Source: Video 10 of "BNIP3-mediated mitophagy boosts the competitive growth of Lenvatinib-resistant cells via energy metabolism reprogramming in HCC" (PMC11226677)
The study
The authors made a lenvatinib-resistant line (Huh7R) by growing the human liver cancer line Huh7 in rising doses of the drug for 6 months. They grow resistant and sensitive cells together or separately and compare their growth and metabolism.

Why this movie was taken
It is one of a set comparing Huh7, Huh7m and Huh7R cultured alone with mixed cultures. Here Huh7R (no fluorescent label) is cocultured 1:1 with Huh7m, which is drug-sensitive Huh7 stably expressing mCherry (red). No drug or other treatment is listed for this movie. Single panel: red mCherry over a grey transmitted-light image, in which both cell types are visible. High content imaging, 10X objective, one image every 30 min for 48 h, starting after the cells attached. The file has more frames than that interval gives, so frames may be repeated or blended. No clock or scale bar is visible in the first and last frames.

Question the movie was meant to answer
How do the red and unlabelled cells each behave and change in number over time when they share a dish?

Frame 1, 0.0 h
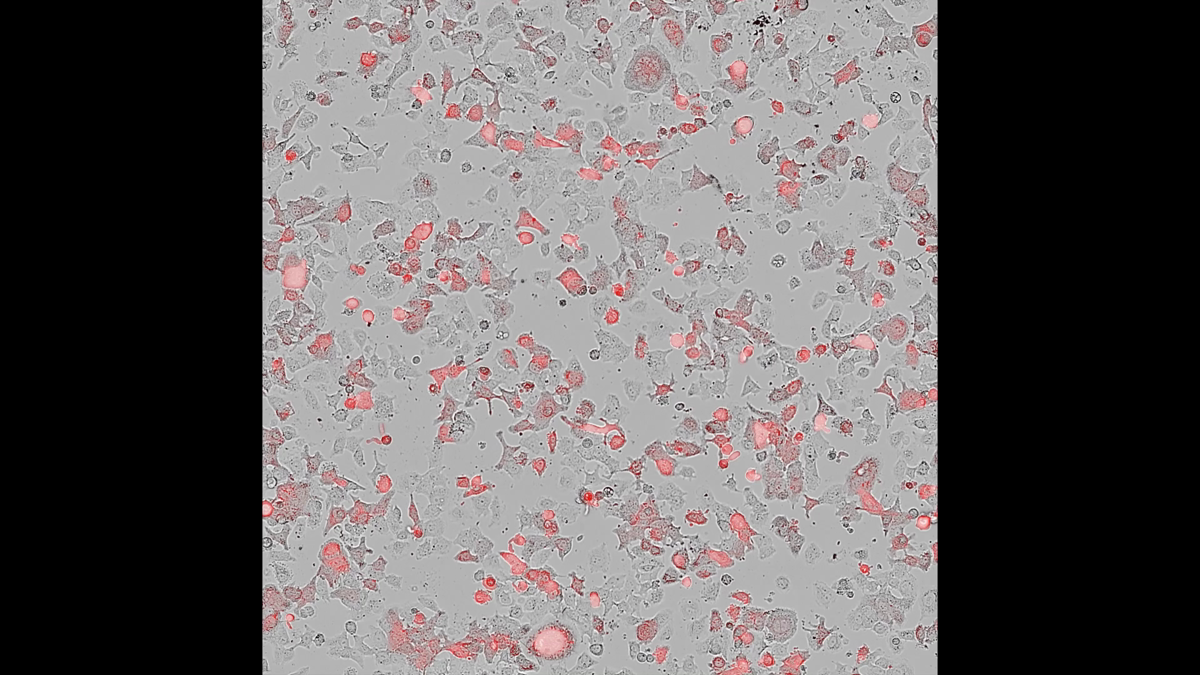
Two versions of one liver cancer line share this dish: drug-sensitive Huh7m cells, marked by mCherry, and unlabelled Huh7R cells selected for lenvatinib resistance. Huh7 are adherent, epithelial-like hepatoma cells that spread on the substrate, form contacts, migrate modestly and round up to divide. Without drug, any difference between the populations should come from intrinsic growth rate or from how they affect each other, through shared nutrients, secreted metabolites, competition for space or direct contact. mCherry reports lineage, not health. Its brightness varies with expression and cell thickness, so dim Huh7m cells could be mistaken for Huh7R.

The culture is attached but subconfluent, with room for both populations to expand. Huh7m and Huh7R are intermixed in small islands and as single cells, so many already touch the other type. Many Huh7R cells lie thin and flat, while Huh7m range from well spread to spindly, rounded or lobed, and a few are giant, probably polyploid. Rounded cells of both types could be entering mitosis, still loosely attached or dying; one frame cannot separate these. The dark, shrunken bodies and fragments suggest some death, perhaps from plating. Whether Huh7m are already under stress from their neighbours cannot be judged without later frames and the monoculture movies.

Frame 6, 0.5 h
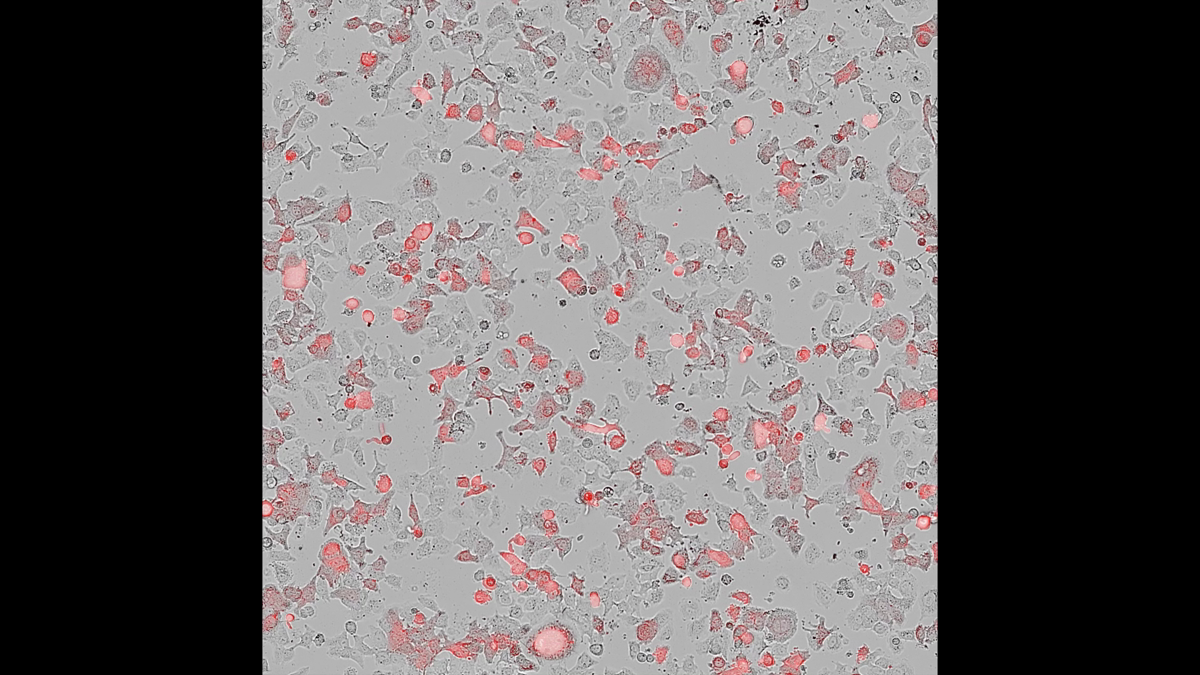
Neither population visibly changes over this half hour. Huh7m and Huh7R cells keep the same outlines, contacts and mCherry pattern, and no cell divides, detaches or breaks up. This stillness probably says little about the biology. Live hepatoma cells would be expected to shift their thin edges at least slightly in 30 min, and a rounded mitotic cell could well progress, yet even the rounded cells and loose fragments look the same. Since images were taken only every 30 min and the file has extra frames, these are most likely repeats of the first time point.

The interval therefore cannot be read as low motility or growth arrest in either line, and it does not settle whether the rounded cells are dividing, poorly attached or dying. The starting mixture remains the baseline for later comparison.

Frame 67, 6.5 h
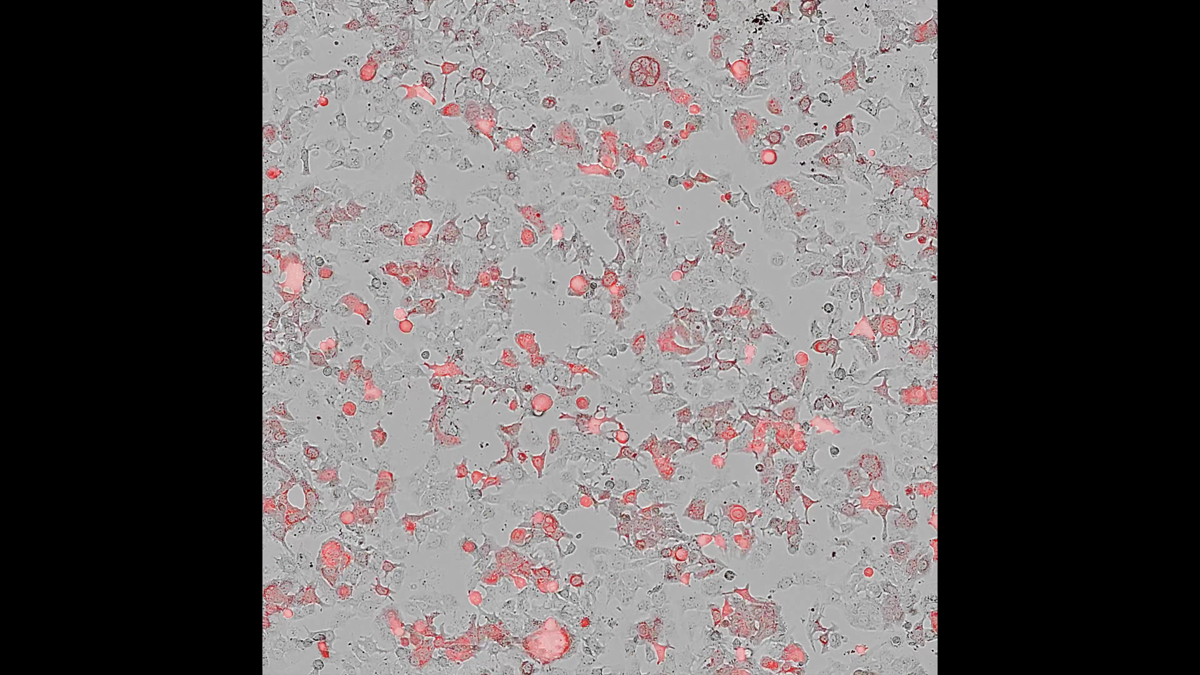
Both populations are now clearly active, mainly settling and rearranging. Huh7R cells flatten further and fill many gaps as pale sheets, while many Huh7m cells draw into compact, angular bodies with thin processes, joining into cords and clusters among them. The wider cover probably reflects mostly spreading and migration, since six hours is short for a Huh7 cell cycle; mCherry-covered area has risen by about a tenth, but a change in either population's number is not yet clear. Huh7m cells take the same spiky shapes and cords in the companion movie where they grow alone, so the habit belongs to the sensitive line and does not need Huh7R neighbours.

Some rounded Huh7m cells below the central-right cluster stay round for several hours, longer than a typical mitosis, so they are more likely poorly attached, arrested or dying. The giant cell near the top gradually condenses around a sharply bounded round body with several compartments, and a few Huh7m cells show concentric outlines. These could be large vacuoles, multiple nuclei or engulfed cells; transmitted light cannot tell.

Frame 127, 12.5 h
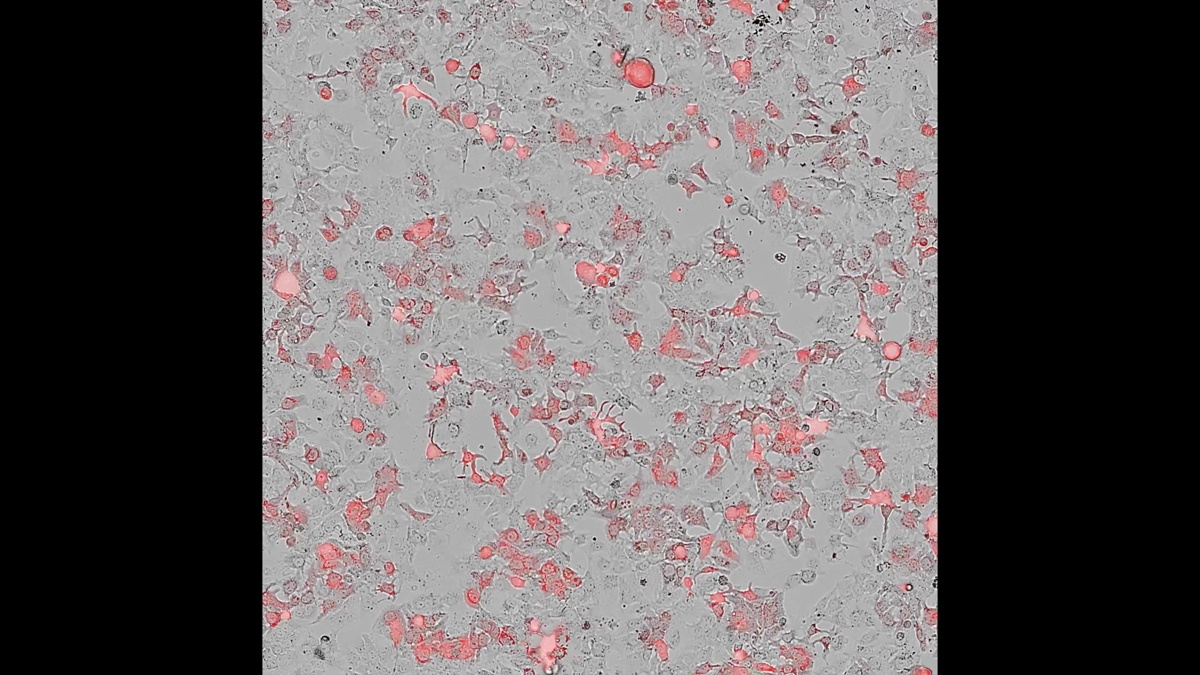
Some Huh7m cells are now completing division. In the central field, a large round cell becomes two adjoining bodies by 9.5 h, which then flatten. Further up, an angular cell rounds and is replaced by two smaller cells by about 11.5 h, beside a large neighbour that stays round. This weakens my suggestion that long-rounded cells are mostly failing: some may be in slow mitosis or delayed attachment, and fewer Huh7m cells are round overall.

Huh7R cells keep spreading; one very broad, flat cell occupies a gap ringed by Huh7m cells. Both populations narrow the gaps, but neither yet clearly outpaces the other.

The giant Huh7m cells take another course. Near the top, the compartmented body becomes a smooth, mCherry-bright sphere between 10.5 and 12.5 h, so its compartments were not permanent. Near the bottom, another contracts into an irregular mass. Attempted mitosis of polyploid cells, detachment or early death could explain either; whether they divide or break up should help decide.

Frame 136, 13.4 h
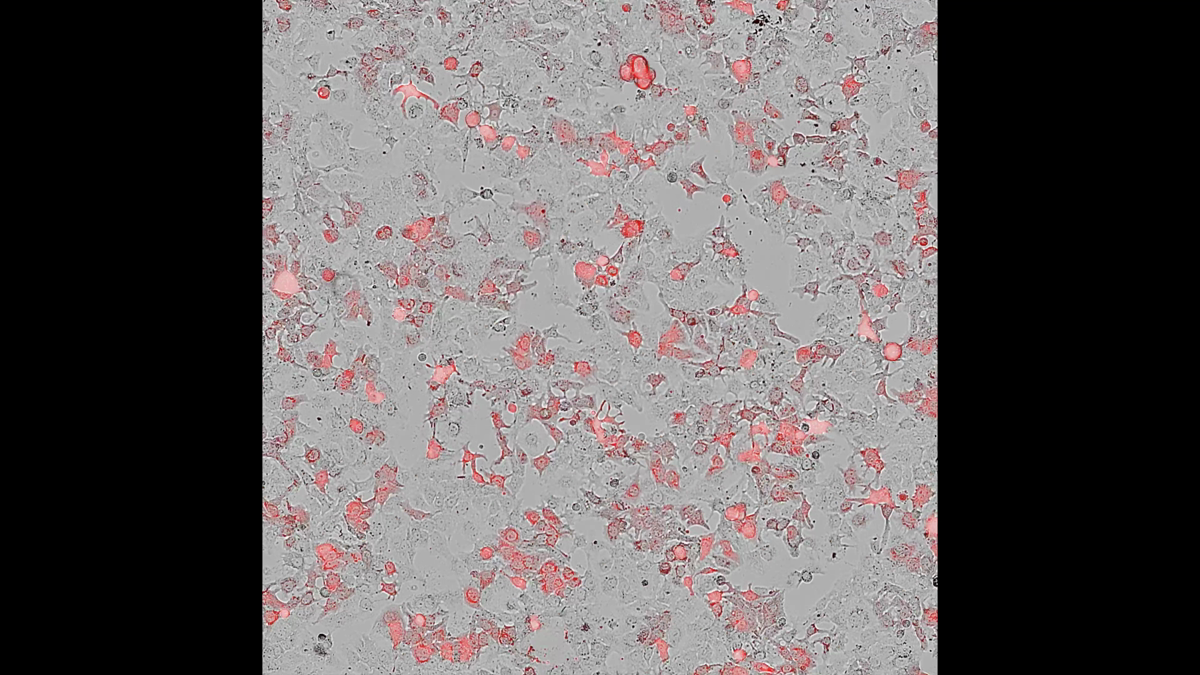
The two giant Huh7m cells now part ways. Near the top, the smooth sphere becomes at least three large, rounded, mCherry-filled lobes between one time point and the next, and the lobes stay pressed together. Coming after a couple of hours of rounding, this fits a polyploid cell cleaving in several directions, as happens when extra centrosomes build a multipolar spindle. Coarse apoptotic blebbing could look similar, and a small neighbour may have joined the cluster. Lobes that flatten and separate would support division; fragmentation or re-fusion would not.

Near the bottom, the contracted giant is gone, leaving only small mCherry-positive remnants. It probably detached or lysed, so its earlier contraction now looks more like failing than mitosis.

In the upper centre, a spread, mottled Huh7m cell gives way to a compact, bright body with processes, probably by retracting. Some rounded cells also vanish from their places, which suggests loose attachment. The Huh7R sheets barely change, and neither population has clearly gained.

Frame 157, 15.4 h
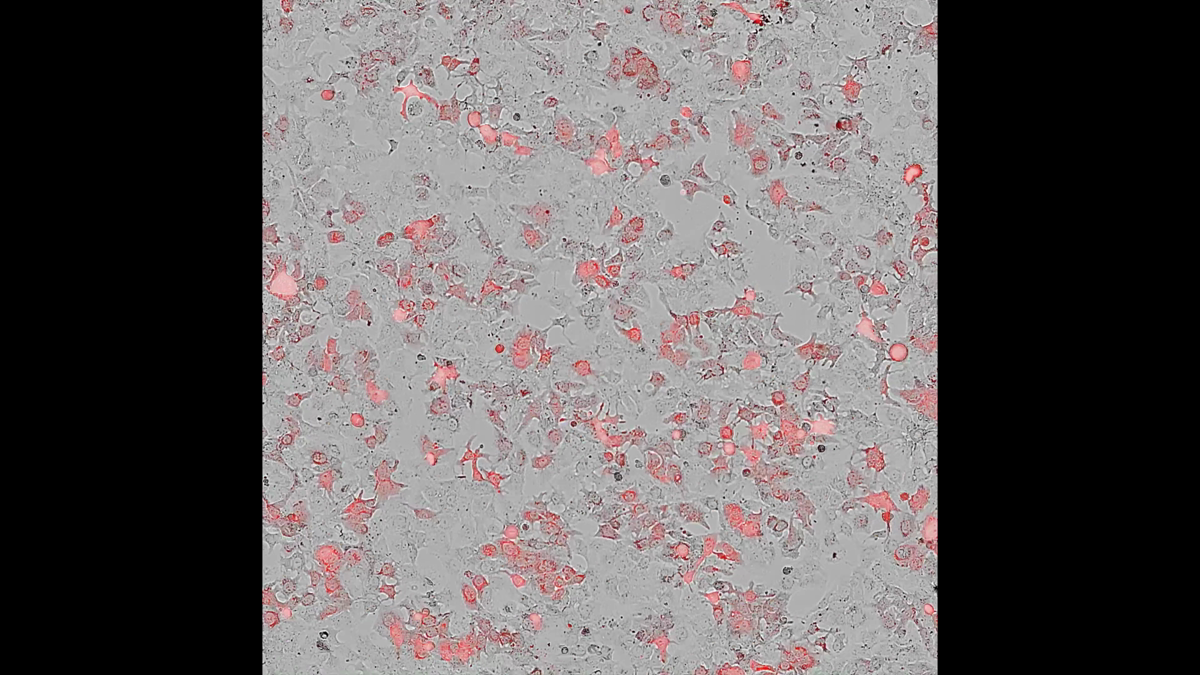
The giant Huh7m cell near the top survives its lobed stage and reattaches. Its bright lobes draw into a single-looking mass by the next time point, then flatten over about an hour into a broad, mottled patch with rounded internal outlines. This argues against apoptotic blebbing. Furrows that regressed after a failed multipolar division would fit, leaving a multinucleate cell, but tightly packed daughters could look the same. The loss of mCherry brightness probably reflects thinning, not lost expression.

The compact bright Huh7m body in the upper centre also relaxes into a wider, dimmer form after about 14 h, so my earlier reading of retraction holds but it was reversible. The opposite occurs elsewhere: several Huh7m cells in the lower-right cluster are newly round by 15.4 h, perhaps entering mitosis, and one at the right edge has condensed into a bright lobed body of uncertain fate.

Huh7R sheets remain spread, yet the large upper-right gap persists. Neither population has a clear numerical advantage.

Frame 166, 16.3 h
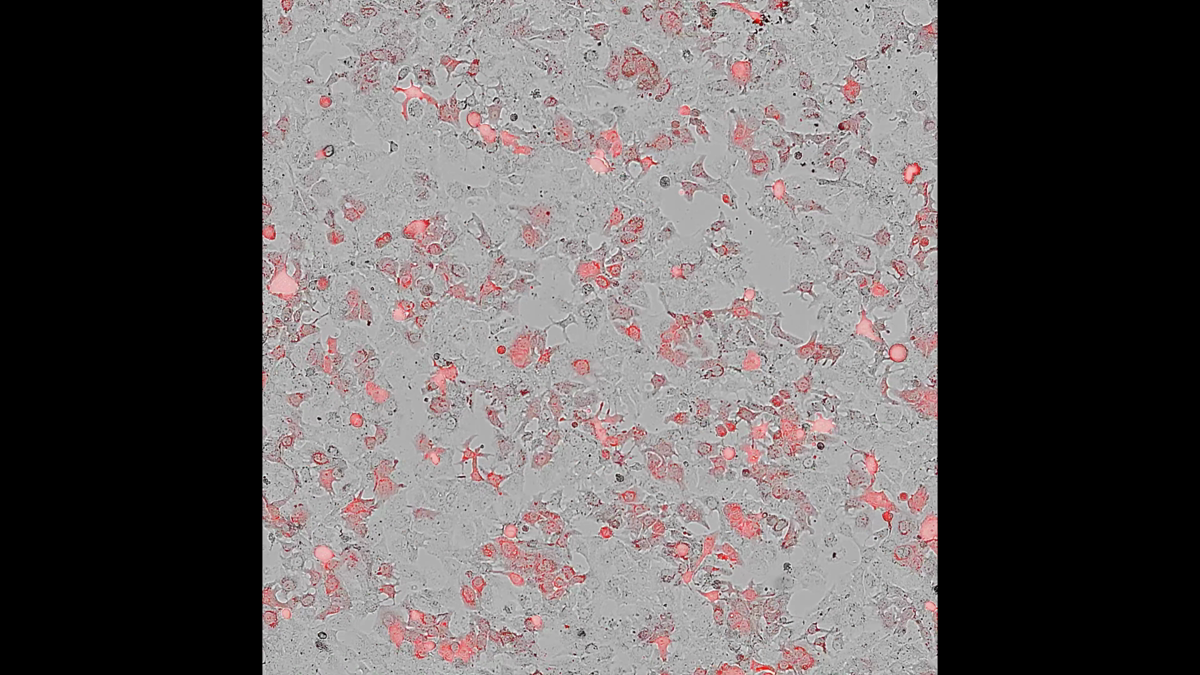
Some Huh7m cells are finishing division while others round or contract. In the lower-right cluster, two of the rounded cells are each replaced by a pair of smaller, adjoining mCherry-positive bodies, all in one step between time points. This supports my suggestion that they were in mitosis, with rounding to cleavage taking an hour or so. Not every round cell follows: the large sphere near the right edge stays round, so it may be arrested or poorly attached, and a small pale one left of the cluster vanishes, probably detached.

Retraction is also fast. Right of the cluster, a spread, spiky Huh7m cell becomes a narrow, bright body trailing a long process, as happens when adhesions release under actomyosin tension. A large mottled cell at lower left condenses into a bright, rounded body; mitotic entry or weakening adhesion could both explain it.

The giant cell near the top stays flat and multilobed, consistent with surviving as a multinucleate cell. Huh7R sheets change little, and these few divisions do not yet establish a Huh7m gain.

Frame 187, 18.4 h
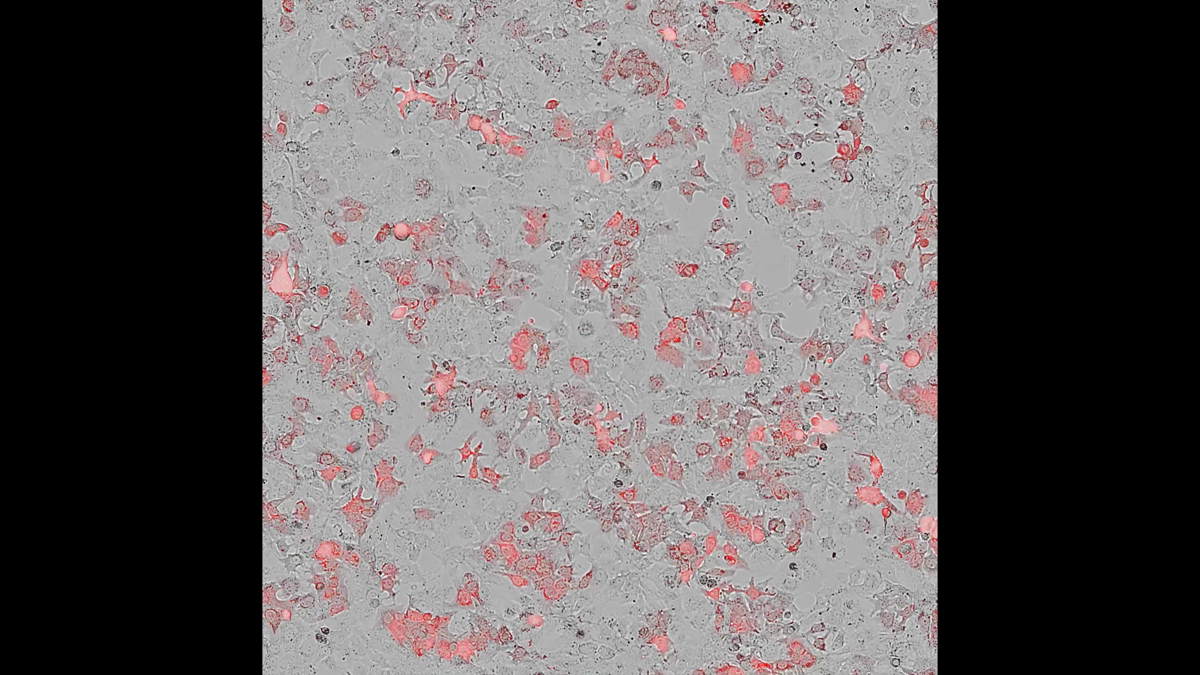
Huh7m cells keep cycling through rounding, division and re-spreading, while a few are lost. In the lower-right cluster, a round cell becomes two stacked bodies within one step after 16.3 h, and both flatten over the next hour, as expected for daughters rebuilding adhesions after cytokinesis. In the centre, the lower cell of a crescent-shaped Huh7m group rounds by 16.6 h, is two adjoining bodies by 17.1 h and has flattened back into the group by 17.6 h, so a whole division takes little more than an hour. In the left-central field, a spread Huh7m cell draws into a sphere by about 17 h and remains round; mitotic entry is likely, though cleavage is not yet seen.

Other contractions end differently. The lower-left cell relaxes again without clear cleavage, and the condensed lobed cell at the right edge vanishes right after 16.3 h, so it probably detached, perhaps dying. The large right-hand sphere is still round, making normal mitosis increasingly unlikely.

The giant cell near the top stays flat and lobed. Huh7R cover remains broad and the upper-right gap stays open; with Huh7m divisions partly offset by losses, neither population shows a clear net gain.

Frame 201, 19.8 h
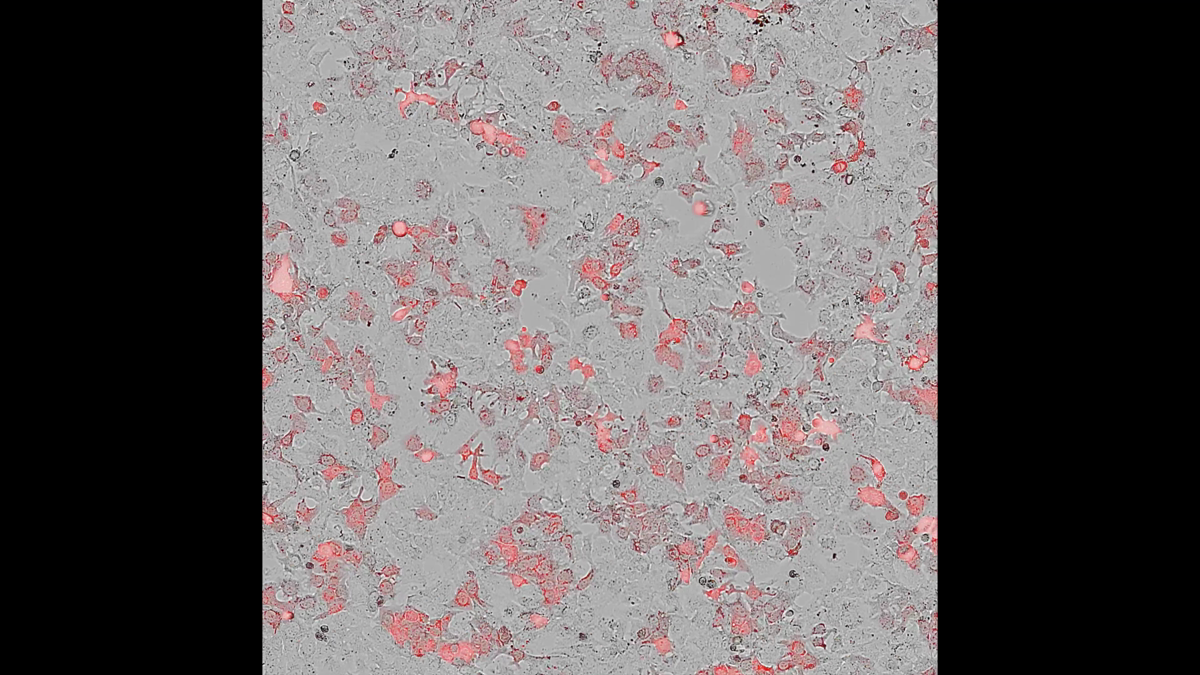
Several Huh7m cells pass through mitosis quickly, while others fail or lose their grip. In the centre, a polygonal Huh7m cell draws into a sphere by 18.9 h and is replaced by two adjoining bodies by 19.6 h, so rounding and cleavage take about an hour here. A crescent-shaped neighbour to its left also condenses and is then replaced by several smaller bodies, probably daughters, although one small sphere beside them could be a fragment.

The long-rounded cell near the right edge becomes lobed from 18.9 h and is an irregular cluster by 19.8 h. After such a long delay, death with blebbing or an abnormal division would both fit; flattening lobes would favour division. The left-central sphere still has not cleaved, weakening my mitosis reading.

Beside the upper-right gap, a small, bright Huh7m cell shrinks to a remnant and disappears, probably dying. The blurred sphere seen nearby from 19.6 h is more likely a floating cell drifting in. Huh7R sheets remain spread, and neither population clearly gains.

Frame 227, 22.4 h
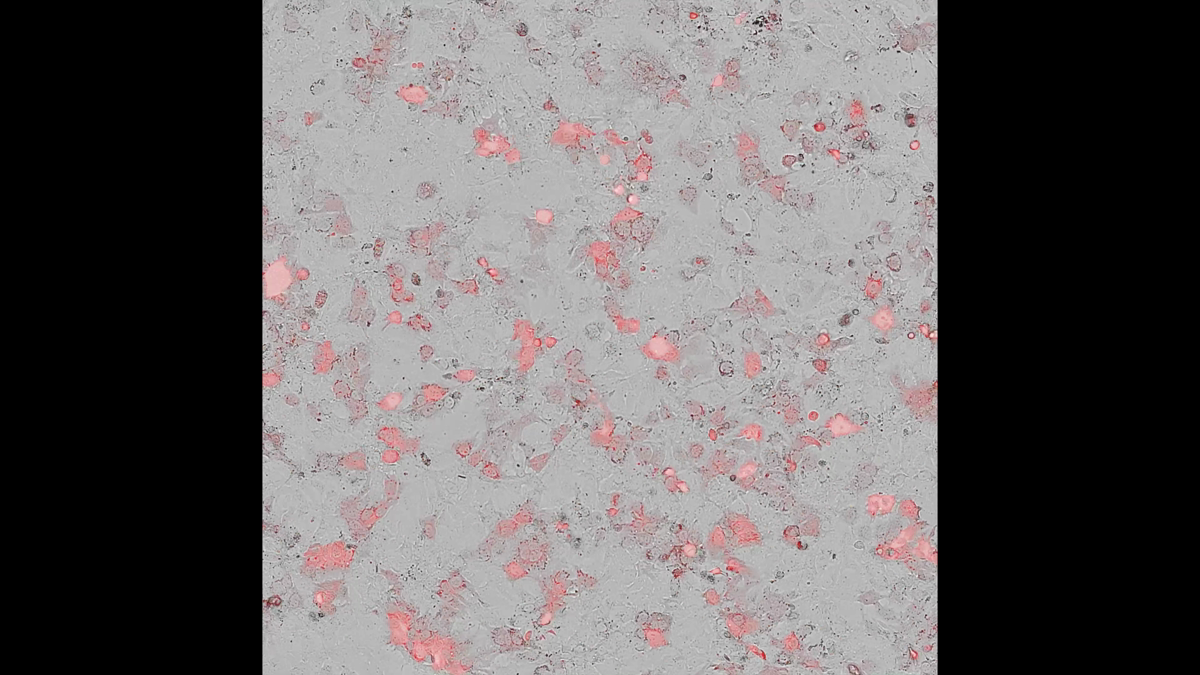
The dish now looks nearly confluent, but this is not a change the cells made in half an hour. Until 21.5 h the upper-right gap stays open, then at 22.0 h both large gaps are covered and many neighbours are rearranged at once. The field differs across this one step about as much as images ten hours apart did before it, and companion movies of the set break at the same point, so recording of the whole plate was probably paused. The elapsed time and any rates across the step are unreliable.

Before the step, the bodies from the central crescent cell flatten into a shared patch by 20.2 h, supporting division. The long-rounded cell near the right edge, lobed since 18.9 h, is gone just after 20 h and leaves only granular debris, so death with blebbing now fits better than an abnormal division. The left-central sphere stays uncleaved through 21.5 h, then is gone, so arrest or detachment fits better than normal mitosis.

After the step, Huh7R appears as a continuous pale sheet, Huh7m patches look sparser and the top giant is dim and granular. mCherry-covered area is about 30% lower, but it falls just as much across the same step in the dish where Huh7m grow alone. A change in imaging between the two runs, with dimmer mCherry and softer focus, therefore probably contributes, and the drop cannot be read as Huh7m death or as competition.

